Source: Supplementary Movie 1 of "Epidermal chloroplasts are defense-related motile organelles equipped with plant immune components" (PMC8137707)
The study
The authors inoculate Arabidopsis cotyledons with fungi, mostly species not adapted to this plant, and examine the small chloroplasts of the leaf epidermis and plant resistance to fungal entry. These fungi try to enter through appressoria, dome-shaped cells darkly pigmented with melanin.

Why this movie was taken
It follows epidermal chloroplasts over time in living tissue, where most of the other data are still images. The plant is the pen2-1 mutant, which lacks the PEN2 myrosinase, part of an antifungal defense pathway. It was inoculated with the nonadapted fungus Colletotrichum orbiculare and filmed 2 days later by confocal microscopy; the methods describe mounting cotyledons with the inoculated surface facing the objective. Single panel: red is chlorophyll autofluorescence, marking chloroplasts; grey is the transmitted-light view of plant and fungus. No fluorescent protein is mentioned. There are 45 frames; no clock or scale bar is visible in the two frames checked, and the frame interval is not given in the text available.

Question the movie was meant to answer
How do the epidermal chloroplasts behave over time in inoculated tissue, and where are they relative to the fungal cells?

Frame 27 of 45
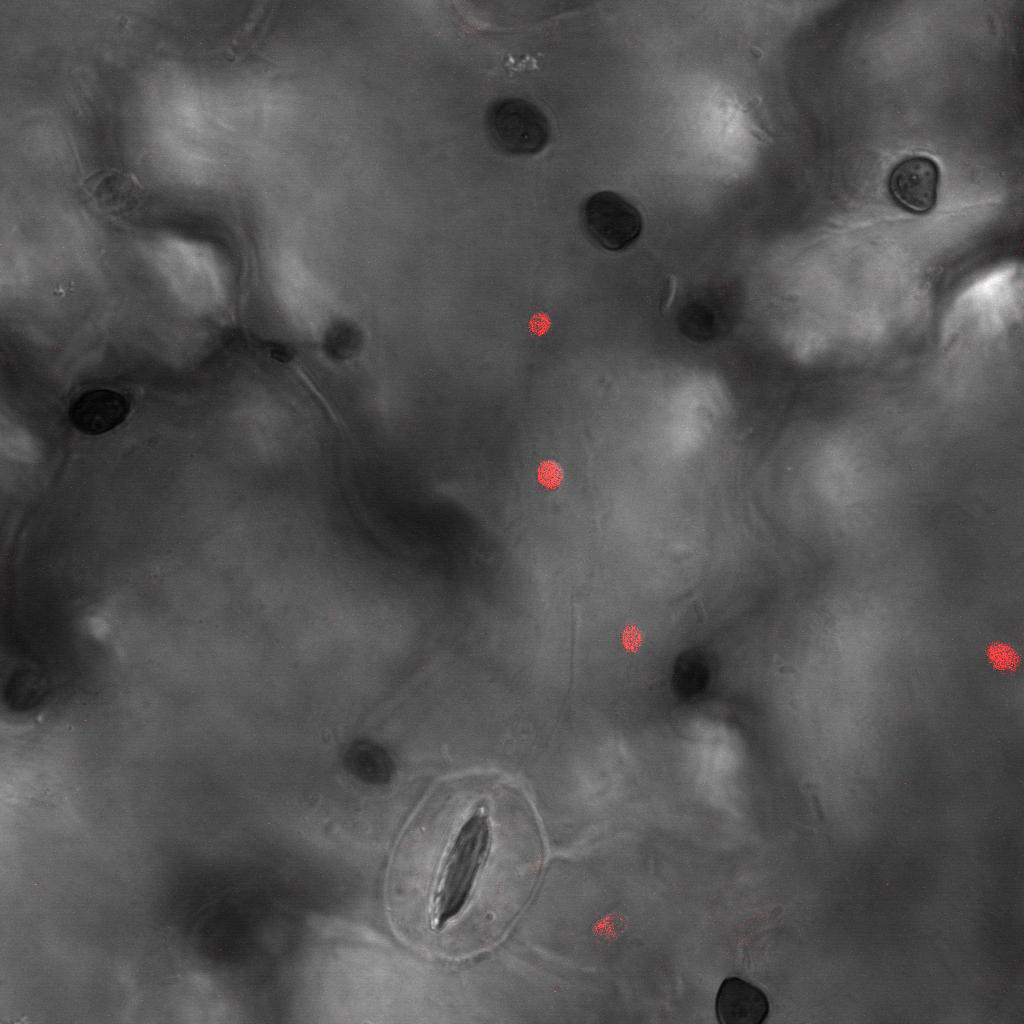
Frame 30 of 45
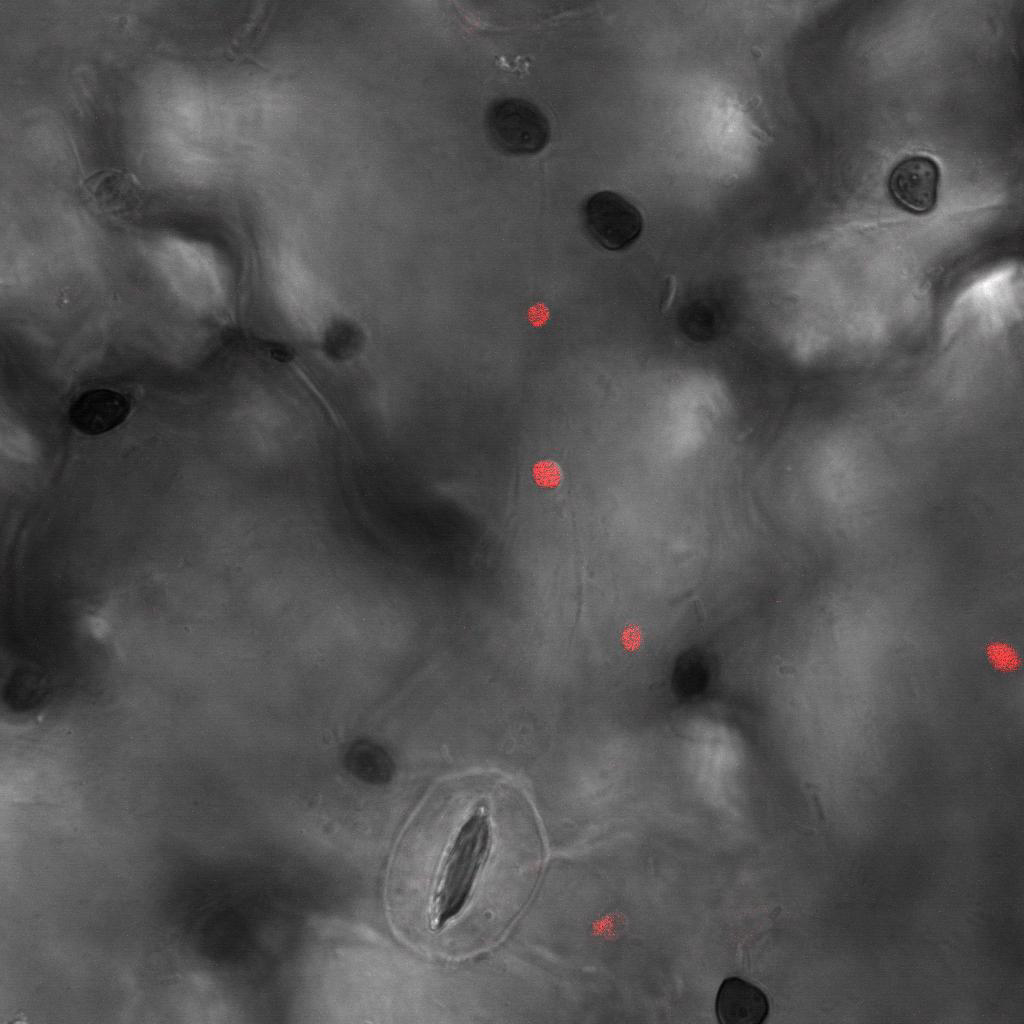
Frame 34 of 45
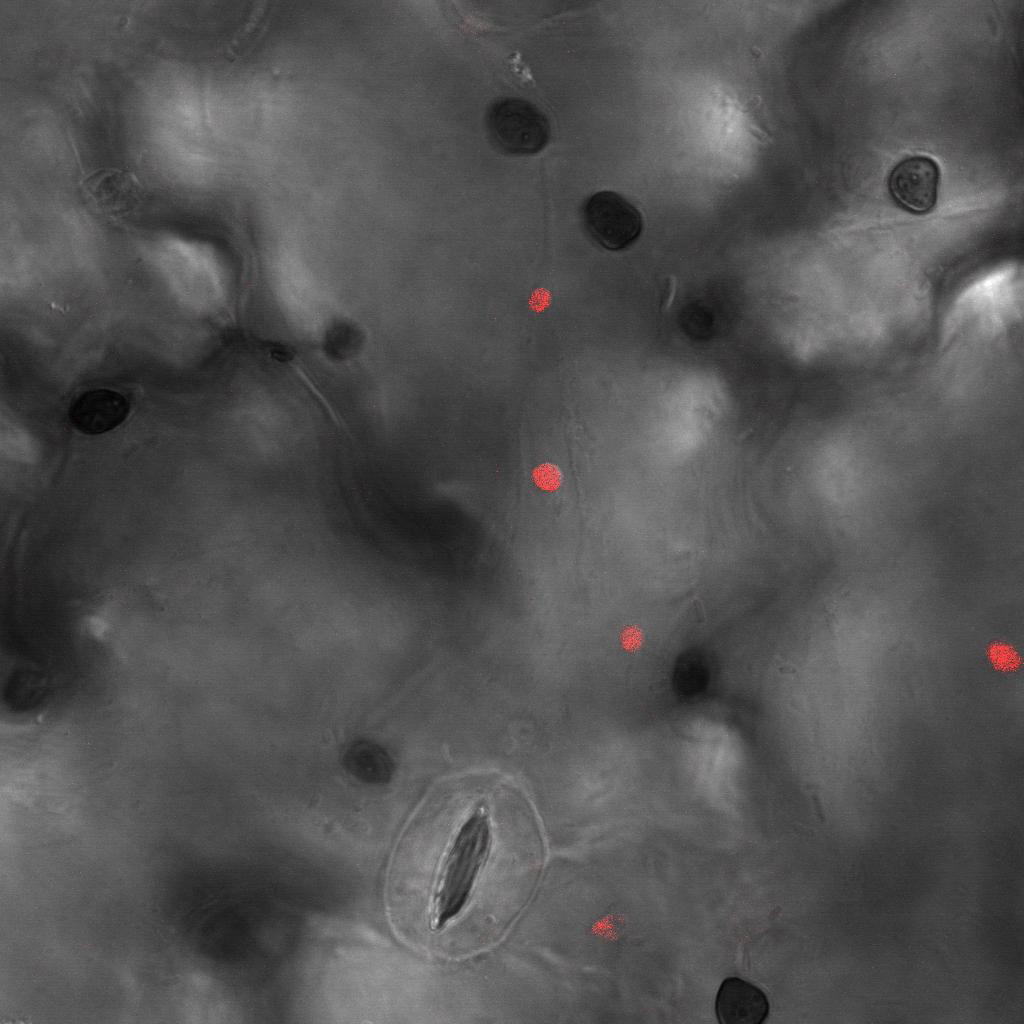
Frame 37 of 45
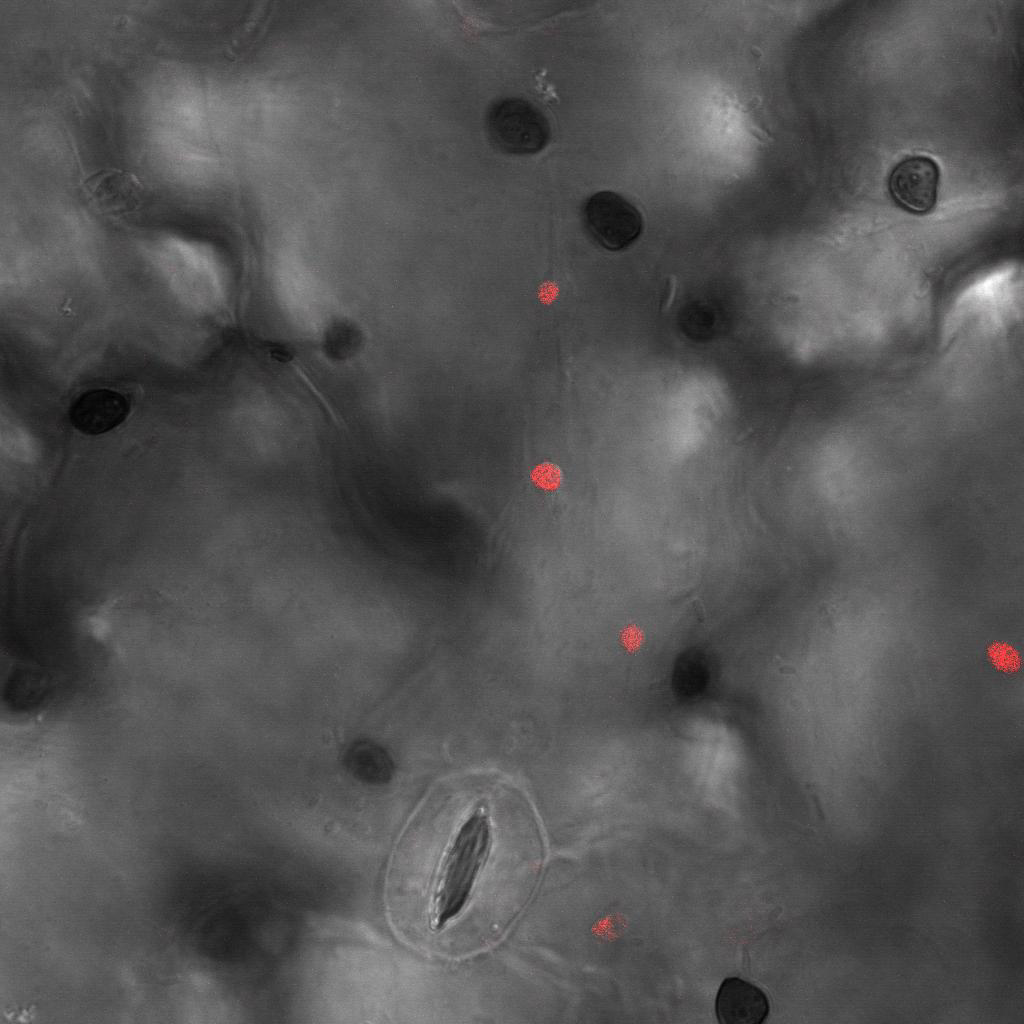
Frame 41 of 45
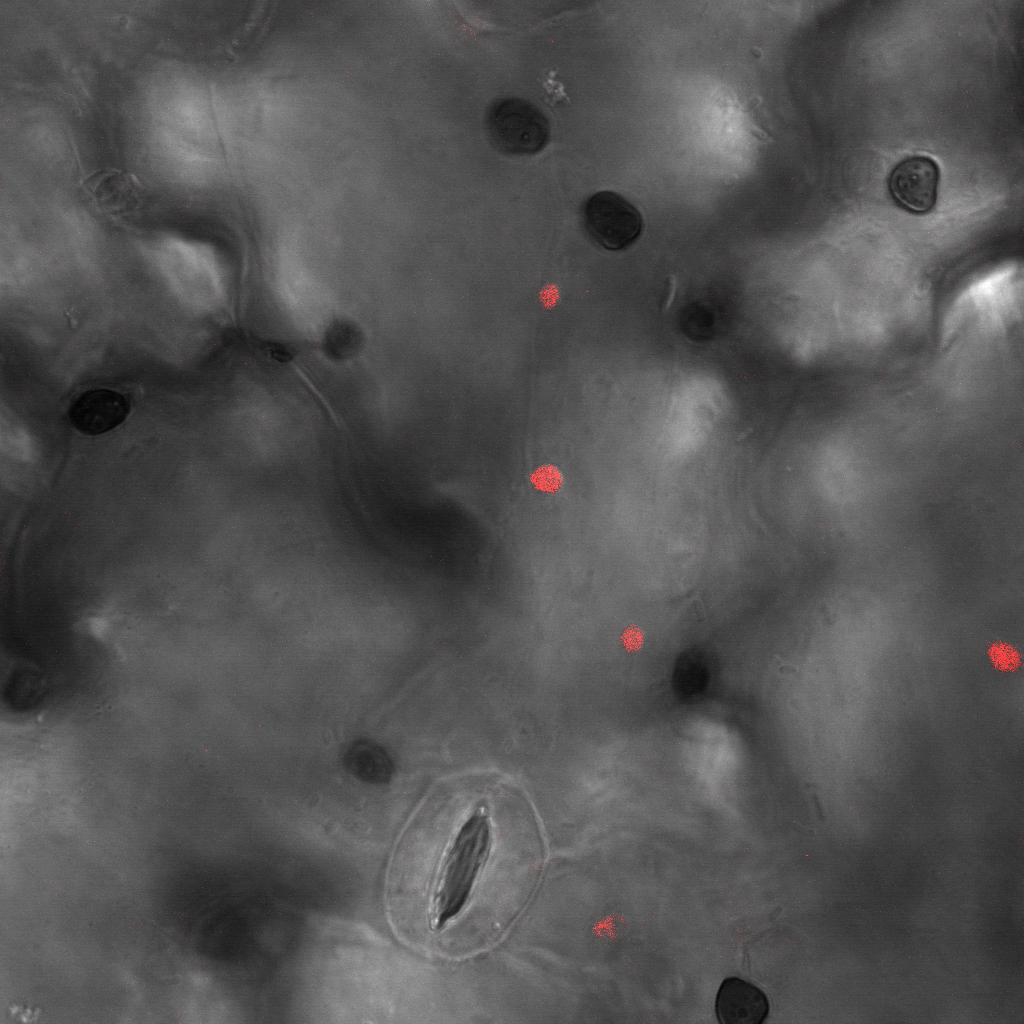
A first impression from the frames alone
A distant granular clump and the mobile chloroplast swing sideways together, as if on one long strand. Seen: the clump slides one way past the far appressorium from about frame 23 to 28, stays there until about 33-34, then crosses back by about 41. The mobile chloroplast drifts slightly the same way to about frames 31-33 and then back the other way over 34-41. By eye the clump swings about one and a half chloroplast diameters and the chloroplast about half of one, so the swing grows with distance from the nearly fixed larger chloroplast. The earlier notes treated the clump as possible debris and described only one of its directions. Inference: both may be cargo on one strand that pivots near the larger chloroplast, so strand swinging, not only transport along it, positions the chloroplast and may take it out of focus. The return swing (34-41) matches better than the outward one, and this is a single case.

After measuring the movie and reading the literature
Swaying cell strand shifts a chloroplast sideways
In one fungus-inoculated leaf cell, a thin strand and the chloroplast at its end shift sideways together by about a micrometre while a granular clump farther off moves the same way, but the strand does not swing like a rod pivoting at the larger chloroplast.

What could not be shown comes first. With no actin, vacuole-membrane or depth data, the strand's nature, the clump's depth and any mechanism are untested. A test for the clump sliding along the strand looked positive but failed once the appressorium's static halo was removed. Everything below is one excursion in one cell; the only other time-lapse gives no usable repeat.

Epidermal chloroplasts in fungus-challenged Arabidopsis move fast, and the movie shows that. The first reader saw a granular clump beyond an appressorium and the mobile chloroplast swing sideways together, and proposed one strand pivoting near a larger, nearly fixed chloroplast.

The movements are real. Appressoria stay within 0.35 px. The clump moves 30 px left and 45 px back; the chloroplast 7 and 14 px. In frames 32-41 their positions match (r 0.99), and after correcting for choosing the best window p is 0.001-0.02. Against this, r is 0.12 in frames 3-21, outward steps do not correlate (-0.13), and the whole-movie position test gives p 0.11. The match is therefore firm only for the return.

A fine strand ends at the chloroplast, and in frames 33-38 both shift right by about 10 px, roughly 1 um by the Supplementary Fig. 7 scale. Sideways strand movement with the chloroplast is therefore seen in 1 of 1 return excursion. Which one drives the other is inferred.

The proposed pivot is contradicted. Swing about the larger chloroplast should grow toward the clump; instead the strand shifts about 10 px midway and 4-5 px beside the far appressorium, although the trend weakens if two mistracked rows are kept. The strand bends there, and the clump lies to one side of its visible continuation in frames 14-22. A strand passing beside the larger chloroplast moves while that chloroplast stays put. The clump does have a sideways component on the way out, and a faint second line passes near it, so it may ride another strand. The size comparison between clump and chloroplast cannot establish a pivot.

The best account is ordinary strand shifting in a streaming cell. The paper shows this field and the chloroplast's travel (Supplementary Fig. 7) but the passages read do not discuss strand or clump; Figs. 1, 2 and 10 are stills or counts. Laterally moving linear strands are reported in the same tissue. What is left as new is one measured case of a chloroplast displaced with its strand, least mobile beside an appressorium. Whether the appressorium anchors it is unknown.

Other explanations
(1) One strand pivoting near the larger chloroplast, carrying both cargoes: about 5%. For: clump swing exceeds chloroplast swing; return r 0.99; the outward clump motion has a 15-28 px component across a strand at 33-60 degrees, so some sideways motion is real. Against: strand shift falls toward the clump; the strand bends at the appressorium, and the clump lies well to one side of its visible continuation in frames 14-22; a strand beside the larger chloroplast, about 20 px to its left, moves 6-7 px right by frame 41 and 8-12 px by 45 while that chloroplast is nearly fixed. (2) Clump on a separate strand or branch: compatible with the best reading, about 30% within it. For: a faint second line passes beside the clump in frames 17-22. Against: not traced to the chloroplast strand. (3) Clump transported along the strand: possible, about 35% within it; return direction is 34-36 degrees, but the matching strand line failed the halo control. (4) Coincidence of independent drifts: about 10%. For: r 0.12 earlier, outward step r -0.13, whole-movie p 0.11. Against: window-corrected p 0.001-0.02. (5) Surface debris or another cell: about 10%; no z data. (6) Stage drift or splice: under 1%.

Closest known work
PMC2435237 (opened) is nearest: in Arabidopsis cotyledon epidermis, diffuse linear GFP-tubulin strands below the cortical array often appear to move laterally before disappearing, also away from touched cells; strands focus on infection sites. Same: tissue and sideways-moving strands. Differs: no chloroplast or clump displaced. Left as new: one measured case of a chloroplast displaced with its strand. PMC2504477 (opened): transvacuolar strands with F-actin are tracks for fast organelles; no sideways displacement in passages read. PMC10726010 (opened): plastids and ER move in tandem; differs by mechanism and scale. PMC13680970 (opened): hitchhiking and flow models of linked organelle motion. PMC9967756 (opened): review of actin-supported strands. PMC8999904 (opened): review of epidermal chloroplast movement, no strand swing in passages read. A 2004 BY-2 study of strand rearrangement is recalled only; the search did not return it.

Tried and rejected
Claim dropped: clump travel along a 36-degree strand; the line in frames 34-35 did not survive halo removal, though the same measure does recover the visible strand in frames 14-17 at 45-60 degrees. First clump tracker locked on to the appressorium and was replaced, with overlay on all 45 frames. Drift windows in a check missed the appressoria and were redone. A first path tracker gave 7 px near the appressorium and 10-12 px lower for frames 31-38, in line with a check. Rows at y 274 and 282 in a check were discarded as mistracked; with them included the rank trend is weaker (p 0.06-0.09). Strand tracking in frames 9-31 is weak. The Movie 8 variation map is dominated by background texture.

